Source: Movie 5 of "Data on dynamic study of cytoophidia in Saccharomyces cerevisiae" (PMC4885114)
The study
The authors film budding yeast strains from the GFP clone collection, each with one of six filament-forming proteins fused to GFP. Cytoophidia are the foci or filaments that these proteins form; they are tracked in each frame to analyse their dynamics.

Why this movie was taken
It is the raw recording for Glt1p (glutamate synthase). White signal is Glt1p-GFP; no other marker is described. Living stationary-phase cells, diluted in PBS, lie in a single layer on a glass-bottom dish at room temperature. Single panel, laser-scanning confocal, 63X objective, 1.29 s per frame, about 10 min; the printed clock runs from 0.00 to 601.14 s. Scale bar 10 µm. The movie was cropped and compressed for publication.

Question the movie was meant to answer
What, if any, motion do the Glt1p-GFP structures show in living cells over ten minutes, and does it differ between structures?

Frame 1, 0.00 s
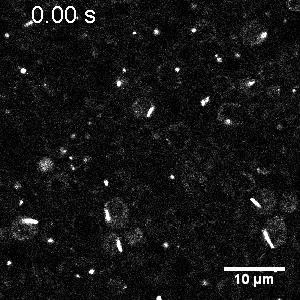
Glt1p is yeast's NADH-dependent glutamate synthase. It turns glutamine and 2-oxoglutarate into two glutamates, linking nitrogen assimilation to carbon metabolism. In other work, few growing cells contain Glt1p filaments; they become commoner and longer as cultures enter stationary phase [PMC4920916], perhaps to store the enzyme or tune its activity. Removing carbon alone did not trigger them, unlike CTP synthase filaments [PMC6221361]. These stationary-phase cells have already assembled theirs, so the movie tests how the finished structures move: whether they are anchored, diffuse, or are carried about, and whether long and short ones differ.

At the start, Glt1p-GFP is strongly concentrated in compact structures, over a weak diffuse pool that faintly outlines some cells. Several cells hold one nearly straight rod, roughly 2–3.5 µm long in cells about 4 µm across, so a rod can span much of the cell. Rods often lie near the cell edge, and one focus sits on a thin cytoplasmic rim around a dark interior, probably the vacuole, which would leave little room to move. Many other structures are compact foci, either truly short assemblies or rods seen end-on or clipped by the optical section. One has a ragged outline, possibly because it moved during the scan. A few cells show only diffuse signal, but their assemblies may lie out of plane.

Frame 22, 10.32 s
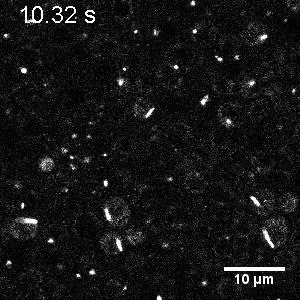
The Glt1p assemblies jiggle but stay in place: over ten seconds none crosses its cell, and how much they move depends on the structure. The longest rod and those at lower left barely shift, which fits slow diffusion of a large object in crowded cytoplasm, confinement by the cell edge and vacuole, or anchoring. One rod in the upper half of the field rocks back and forth by some 15–20° while its centre stays near the same edge of the cell. In the upper cell of the pair at lower right, the rod swings by about 20–25° within eight seconds and is nearly back by ten, so its orientation is not fixed either.

Some foci move more. One hops about 0.4 µm within the first four seconds and then stays nearby, and a close pair turns as a unit, suggesting linked assemblies or one bent structure. This looks like confined thermal motion rather than directed transport. Several foci fade or appear, probably by crossing the optical section rather than disassembling. The ragged structure stays lobed as it turns, so scan motion alone is unlikely to explain its shape.

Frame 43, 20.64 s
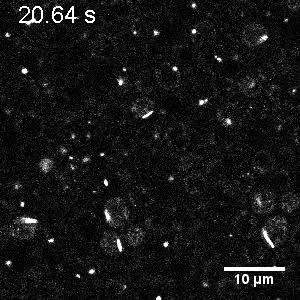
Glt1p rods not only rock but can also slide along the cell edge and leave the focal plane, so even rods about half a cell long are not immobilised by their length. The rocking rod in the upper half turns by roughly 20° and slides about 0.4 µm along its cell's edge, mostly in the first four to five seconds, then holds its new pose. It stays roughly parallel to the edge, as expected if thermal motion is guided by the narrow space beside the cortex; a loose tether is also possible.

In the upper cell of the pair at lower right, the rod shifts slightly inward, then within about 1–2 s blurs to a hazy patch. It probably tilted or moved out of plane, since disassembly should be slower and the neighbouring cell's rod stays sharp, arguing against focus drift.

The ragged structure turns by about 30°, its large and small lobes still together, supporting a physical link. Other long rods remain nearly still, so mobility differs between cells.

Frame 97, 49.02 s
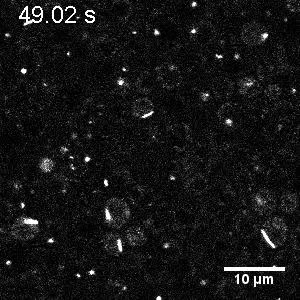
Glt1p rods leave and re-enter the optical section intact, so fading mostly reports motion in depth. In the upper cell of the lower-right pair, the rod that had blurred at about 20 s is sharp again near 35 s, then hazy by 40 s. Such a quick return supports tilting or drifting rather than dissolving and rebuilding.

The rocking rod's last pose was only temporary: by 27–28 s it lies flat, having slid about 0.7 µm around the curve, then it swings back to a steeper angle by about 40 s and relaxes partway, always beside the same edge. Reversals that return it close to its starting place fit thermal motion in a confined space, or on a loose tether, better than motor-driven transport.

The lobed structure dims from about 40 s as its visible part shifts about 1 µm, so part of it has probably left the plane. The focus on the cytoplasmic rim and other neighbours stay bright, arguing against bleaching or focus drift. The longest rods barely move.

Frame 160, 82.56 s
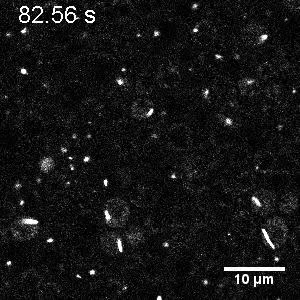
The rocking Glt1p rod now shows that it is free to slide along the cell edge. In steps between 49 and 71 s, it swings by some 55–60° from a shallow slant to nearly upright while its centre moves about 1.1 µm around the curve; by 82 s it has come roughly halfway back. It keeps turning with the edge, so the cortex probably guides its thermal motion. A short fixed tether now looks unlikely, though a sliding attachment is possible. Its shorter outline at 82 s suggests tilt.

In the upper cell of the lower-right pair, the rod goes from haze to a partial streak at 59–66 s, blurs again, then returns as a sharp rod about 2 µm long by 76 s. The lobed structure is also bright again by about 60 s, close to where it had dimmed. Intact recovery after fading further supports motion in depth over disassembly.

The longer rod in the lower cell of that pair, and those at lower left, barely move throughout, so confinement or anchoring differs between cells.

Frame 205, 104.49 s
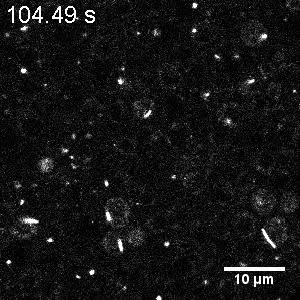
Glt1p rods keep moving in place, and their fading and return still fit motion in depth better than disassembly. The rocking rod first steepens to about 70° by 93 s, then swings to about 35° by 101 s as its centre slides some 0.5 µm along the cell edge, before tilting partway back. This reverses the earlier slide toward upright, strengthening the case for guided thermal motion over directed transport.

In the upper cell of the lower-right pair, the rod is sharp until 85 s, shrinks and dims from 89 s, and is only haze from 97 s to the end. This exit is slower than the one near 20 s, so it may be tilting gradually. Loss of the structure cannot be excluded until it returns, but a streak in an upper-right cell fades by 89 s and returns by 97 s.

The neighbour's longest rod stays put, turning only about 5°; its slight bow hints at flexibility, though motion during the scan could contribute.

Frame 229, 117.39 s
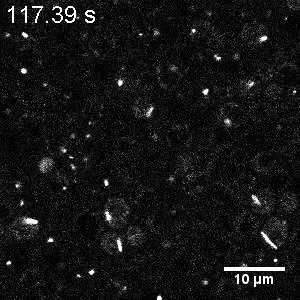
The Glt1p rod in the upper cell of the lower-right pair had left the optical section rather than dissolved, which settles the doubt in my last note. Its cell holds only haze until about 108 s, a partial streak appears near 111 s, and by 113 s a sharp rod about 2 µm long lies at the cell's outer edge and stays there. Regaining its earlier length within a few seconds fits tilting or drifting back into focus far better than fresh assembly.

The rocking rod flattens briefly at 107 s, then swings to about 60° by 117 s, sliding about 0.4 µm along the same edge: another reversal, as expected of guided thermal motion. The lobed structure goes from dim and drawn out to a compact, bright focus by about 109–111 s, with only a faint trace of its smaller lobe beside it. Its large body has probably turned or moved fully into the section while the small lobe lies mostly out of it, so how many lobes show depends on orientation.

Even the longest rod now turns by about 10°, mostly in the last few seconds, with little shift of its centre, so it is hindered but not rigidly fixed.

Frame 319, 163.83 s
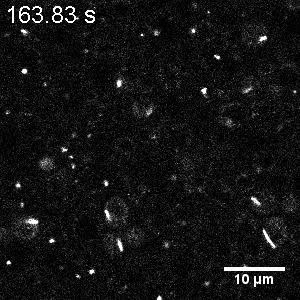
The most hindered Glt1p rod, in the lower cell of the lower-right pair, now swings clearly: it flattens until about 125 s, to some 20° from its angle just before this interval, then steepens back by 15° by about 145 s while its centre shifts only 0.2–0.3 µm. It keeps the same slight outward bow along the cell edge while it turns, so the bow belongs to the rod rather than to one scan. It may be held curved against the cortex or be built curved.

In the cell above, the rod swings about 35–40° flatter by 133 s as its centre moves nearly 1 µm inward, dims, and is back near its first angle and place and sharp by 156 s: a reversible excursion, as expected of confined thermal motion.

The rocking rod loses its sharp outline by about 120 s and shows only dim partial streaks along the same edge to the end, so it is probably tilted or just out of plane. The upper-right streak fades by 139 s and returns about 1 µm away, so it has moved as well as tilted. The focus on the cytoplasmic rim also dims to about half its brightness, probably by drifting in depth, since fixed foci stay bright. The lower-left rods still barely move.

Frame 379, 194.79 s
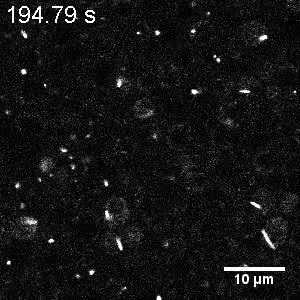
Glt1p assemblies still rotate and drift on their own schedules, now most clearly on the right side of the field. The upper-right streak comes into focus as a rod nearly 2 µm long by about 179 s, then flattens gradually, for a net turn of roughly 30°. A nearby lobed structure travels about 1.6 µm, mostly after 174 s, with small backward steps. That is the largest net shift in this interval, but the uneven path fits diffusion as well as transport, and whole-cell movement is possible because its cell outline is not visible.

In the upper cell of the lower-right pair, the rod steepens slightly and dims by 174 s, flattens while still faint, and is sharp again by 190 s. It has returned to the section but not to its old pose: it ends some 15° flatter and about 0.6 µm further inward, so small excursions need not cancel. Below it, the longest rod keeps its pose, so the field itself is steady.

An upper-left focus lengthens into a short rod by 179 s, supporting the idea that some foci are tilted rods. The rocking rod leaves only haze, so it probably remains out of plane.

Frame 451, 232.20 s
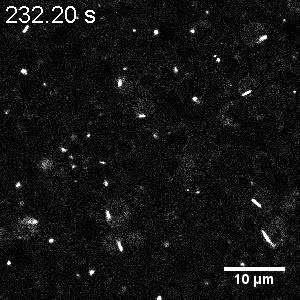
Glt1p rods keep swinging in both directions. In the upper cell of the lower-right pair, the rod stays sharp while it flattens by about 20° until 213 s, then steepens past its starting angle to about 40°, near the same place. This shows rocking within the plane and fits confined thermal motion. The upper-right rod turns more steadily, by about 30°, so slow rotation need not reverse over 40 s.

The upper-left short rod contracts to a focus, then by 232 s lies at a new slant, as expected if it passed end-on. In the cell with the rocking rod's haze, a short sharp streak appears at the edge by 226 s, probably that rod returning.

The lobed structure pauses until 213 s, then moves about 1.2 µm quite steadily in 19 s. This weakens the case for simple diffusion, though a slow cell roll is possible.

Several small foci appear where little was visible, probably by entering focus. The longest and lower-left rods barely move.

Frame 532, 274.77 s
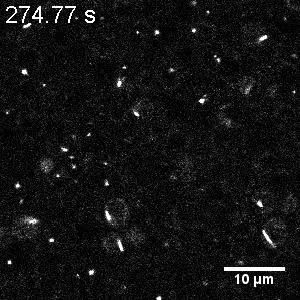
The rocking Glt1p rod appears to be back in the section, still moving along its cell's edge. Its nearly flat streak contracts to a compact focus by 239 s, stays compact for over 20 s, then lengthens from about 264 s into a rod slanted by some 45–50°. It ends about 1 µm further round the curve, so its tilt again follows the edge. This fits diffusion guided by the cortex, although the later faint extension suggests that part of the rod remains out of plane.

The upper-right rod steepens from about 25° to nearly 60° by 267 s, then dims to a hazy streak by 275 s, probably by tilting or leaving the section. In the upper cell of the lower-right pair, the rod shortens from about 2 µm to little over 1 µm by 260 s while staying bright, as expected if it is tipping toward end-on.

The lobed structure moves about 1.2 µm, mostly in a step at 249–253 s, then pauses with slight backtracking, while its small lobe swings around the large one. This irregular path weakens my earlier case for steady movement; diffusion or cell rolling remains possible.

The longest rod stays in place and bowed, showing that mobility still differs between structures.

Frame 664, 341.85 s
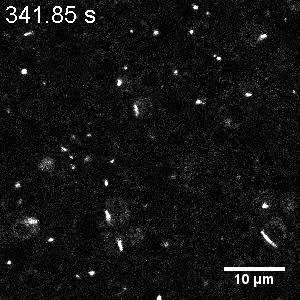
Glt1p assemblies keep wandering without a lasting direction. The lobed structure drifts about 1.2 µm by 320 s, back to where it had been near 235 s, then reverses again and recovers more than half that distance by 342 s. These reversals strengthen the case for diffusion or passive cell movement and leave little support for steady transport.

The upper-right rod had only tilted or left the section: by 285 s it is sharp and steep. It then flattens unevenly and by about 326 s shortens to little more than half its length, probably tilting in depth rather than losing subunits.

The rocking rod is upright by 281–285 s, dims and shortens by 320 s, returns as a focus and is an upright rod by 342 s, now beside the edge of its cell opposite its starting place. In the upper cell of the lower-right pair, the assembly stays compact throughout, as expected if its rod is nearly end-on, yet it drifts about 0.9 µm further into the cell.

The longest rod holds its place but turns by about 10° and bows slightly more at the end, consistent with a flexible filament following the cortex or a curved one rolling. The lower-left rods barely move.

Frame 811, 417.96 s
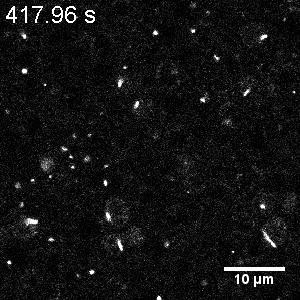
The rocking Glt1p assembly now makes one of its longest runs: a compact focus by 355 s, it travels about 2 µm along the cell edge between about 361 and 385 s, dimming on the way, and then stays near its new place. It lengthens again into a short rod by about 410 s, with its lean switched to match the curve there, so the cortex still appears to guide it. A single run of this kind does not prove transport, because it follows many reversals and the structure afterwards only jitters; a roll of the whole cell is also possible.

The upper-right rod stays compact until about 392 s, then lengthens and steepens to roughly 50°; this supports my reading that it had tilted rather than lost subunits. The upper-left rod becomes a focus, probably turning toward end-on.

The lobed structure now wanders within about 1 µm while its thin projections swing around the bright body, favouring diffusion over lasting transport.

The longest rod stays in place and keeps its gentle bow, its angle varying by only a few degrees. The lower-left rods still barely move.

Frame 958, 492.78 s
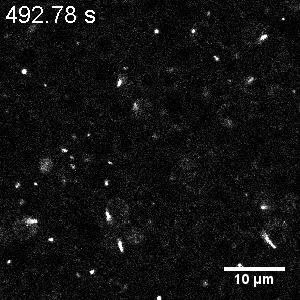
The mobile Glt1p assemblies now spend much of their time out of the optical section, while the hindered ones stay in it. The upper-right rod fades to haze by about 430 s, returns briefly near 436 s, and from about 460 s shows as a weak streak nearly 2 µm away, clearer by 493 s and with a similar slant. It is probably the same rod, and it is now close to where it lay during the first two minutes, so a long excursion can also be undone. The upper-left rod flattens by 450–460 s and then dims to haze.

The lobed structure shows a compact body with side projections at 430 s, then is only haze from 444 s, in nearly the same place. Neighbouring foci stay bright, arguing against bleaching or focus drift, so it has probably moved in depth, though loss cannot be excluded until it returns. The rocking rod stays near the same edge as a compact focus, then from about 470 s varies between a focus and a faint streak. A small rod near the top flattens and then steepens again in place, another reversible rocking.

The longest rod and the lower-left rods keep their places, with only small changes of angle, so the contrast between structures has lasted over eight minutes, favouring persistent differences in confinement or attachment.

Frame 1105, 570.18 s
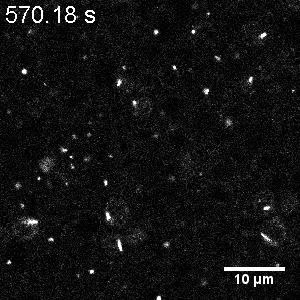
The most hindered Glt1p rod, in the lower cell of the lower-right pair, turns again and this time keeps most of the change: it flattens by 15–20° by 518 s, shows its full length and a clear bow along the edge at 531 s, then stays flat to the end while one end dims. The dim end suggests that the rod has also tipped slightly in depth. Its centre stays near the same place, so it is hindered, not locked. Only the lower-left rods still barely move.

Elsewhere, structures return to the section. The upper-right rod sharpens, becomes haze at 518 s, then reappears and, apart from another dim spell near 553 s, steepens to about 70° by 570 s. The rocking rod comes back as a compact focus by 518 s, still beside its edge, so it is probably near end-on or partly in depth.

Two foci brighten from patches of haze by 544 s, one looking lobed at 557 s. That one is probably the lobed structure: its haze persisted at almost the same spot while it was out of focus, and its return shows that it had moved in depth rather than dissolved. In the upper cell of the lower-right pair, the long-compact assembly starts to lengthen into a flat streak from about 560 s.

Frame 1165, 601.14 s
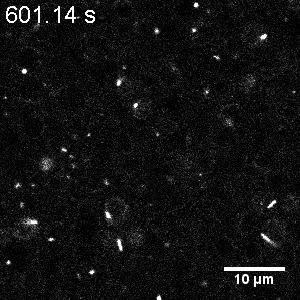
The Glt1p rod in the upper cell of the lower-right pair swings back into the optical section, so its long compact phase was most likely tilt rather than loss of subunits. It is a short, nearly flat streak until about 580 s, lengthens as it steepens at 586 s, and by 591 s is a sharp rod nearly 2 µm long at about 45°, close to its earlier length. Its centre shifts about 1 µm, then it holds that pose.

The upper-right rod goes the other way, fading to haze by 580 s and staying hazy to the end, while a focus at the top of the field sharpens from faint haze. Opposite changes at once argue against focus drift or bleaching.

The longest rod and the lower-left rods keep their places. Over ten minutes, then, individual steps are mostly local and often reversed, but in some cells they add up to travel across much of the cell, while other assemblies stay put. Confined thermal motion probably explains most of it; whether the hindered rods are anchored or merely crowded remains unresolved.

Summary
Glt1p, yeast's NADH-dependent glutamate synthase, is already gathered into rods and foci in these stationary-phase cells, over a weak diffuse pool. Storage or tuning of the enzyme is a plausible role, but this movie cannot test it. The structures move without clear assembly or breakdown. Rods rock, slide along the cell edge, tilt and leave the optical section, then often return near their earlier length (113 s, 591 s).

Small steps, many of them reversed, still add up to cell-scale travel. The rocking rod leaves one edge of its cell, lies at the opposite edge by about 280 s, makes a 2 µm run along it at 361–385 s, and ends as a focus about 2.8 µm from its start, assuming it is one structure. The rod in the upper lower-right cell also ends about 2.7 µm away, with its slant reversed. The upper-right rod moves some 1.5–2 µm away and comes back (after 455 s). The longest rod, bowed from the start, swings by 20° (108–125 s) and ends about 25° flatter without leaving its place, and the lower-left rods hardly move.

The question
The movie answers partly. Glt1p-GFP structures clearly move, and they differ: compare 0, 195, 342 and 601 s. Over about three minutes, the mean squared displacement reaches 1–3 µm² for the mobile structures, plateaus near 0.13 µm² for the longest rod, and is only about 0.02–0.05 µm² for the lower-left rods. Length alone does not predict this, since some compact foci, such as the bright one at upper left, also stay fixed. Frequent reversals (93–113 s, 133–156 s), the lobed structure's backtracking (275–342 s) and exponents of about 0.6–0.9 for the mobile structures favour hindered or confined diffusion over steady transport. A companion analysis of about 700 Glt1p filaments found sub-diffusion with an exponent of 0.61, while noting that very brief active bursts could be missed [PMC4920916]. One optical section cannot separate tilt, depth motion and whole-cell rolling, nor anchoring from crowding. The protein's identity is firm within the published set: one lower-left rod and a small diffusing focus match the authors' separate movies of slow and fast Glt1p structures.

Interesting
1. Mobility differs between cells with similar rods. Their cytoplasm may differ in fluidity, or some rods may be anchored. In other work, energy-depleted yeast restrict particle motion as the cytoplasm acidifies [PMC4850707], and glucose starvation makes cells stiffer and more variable in stiffness [PMC4811765]. The difference here is clear, its cause a guess. Track inert particles beside the rods, measure cytosolic pH, and watch both after glucose is restored or energy depleted.

2. Rods follow the cell edge, and the longest stays bowed along it throughout, most clearly at 531 s. The cortex and vacuole, which enlarges relative to the cell in glucose-starved yeast [PMC4811765], may channel the filaments, or a sliding attachment may hold them there. I am fairly confident of the edge-following and of the curve; whether the rod flexes is unclear, because a rigid curved rod could roll. Fast three-dimensional imaging with membrane and vacuole markers, plus actin and microtubule drugs, would test this.

3. One structure keeps large and small lobes together as it turns (to 21 s; 253–272 s; 380–437 s). It could be a branched filament, a loose bundle or several rods joined; in other work, filaments of different yeast enzymes dock into complexes [PMC11751279]. A physical link is likely; its form is unknown. Super-resolution or correlative electron microscopy could show it, and longer imaging could show whether the lobes fuse.

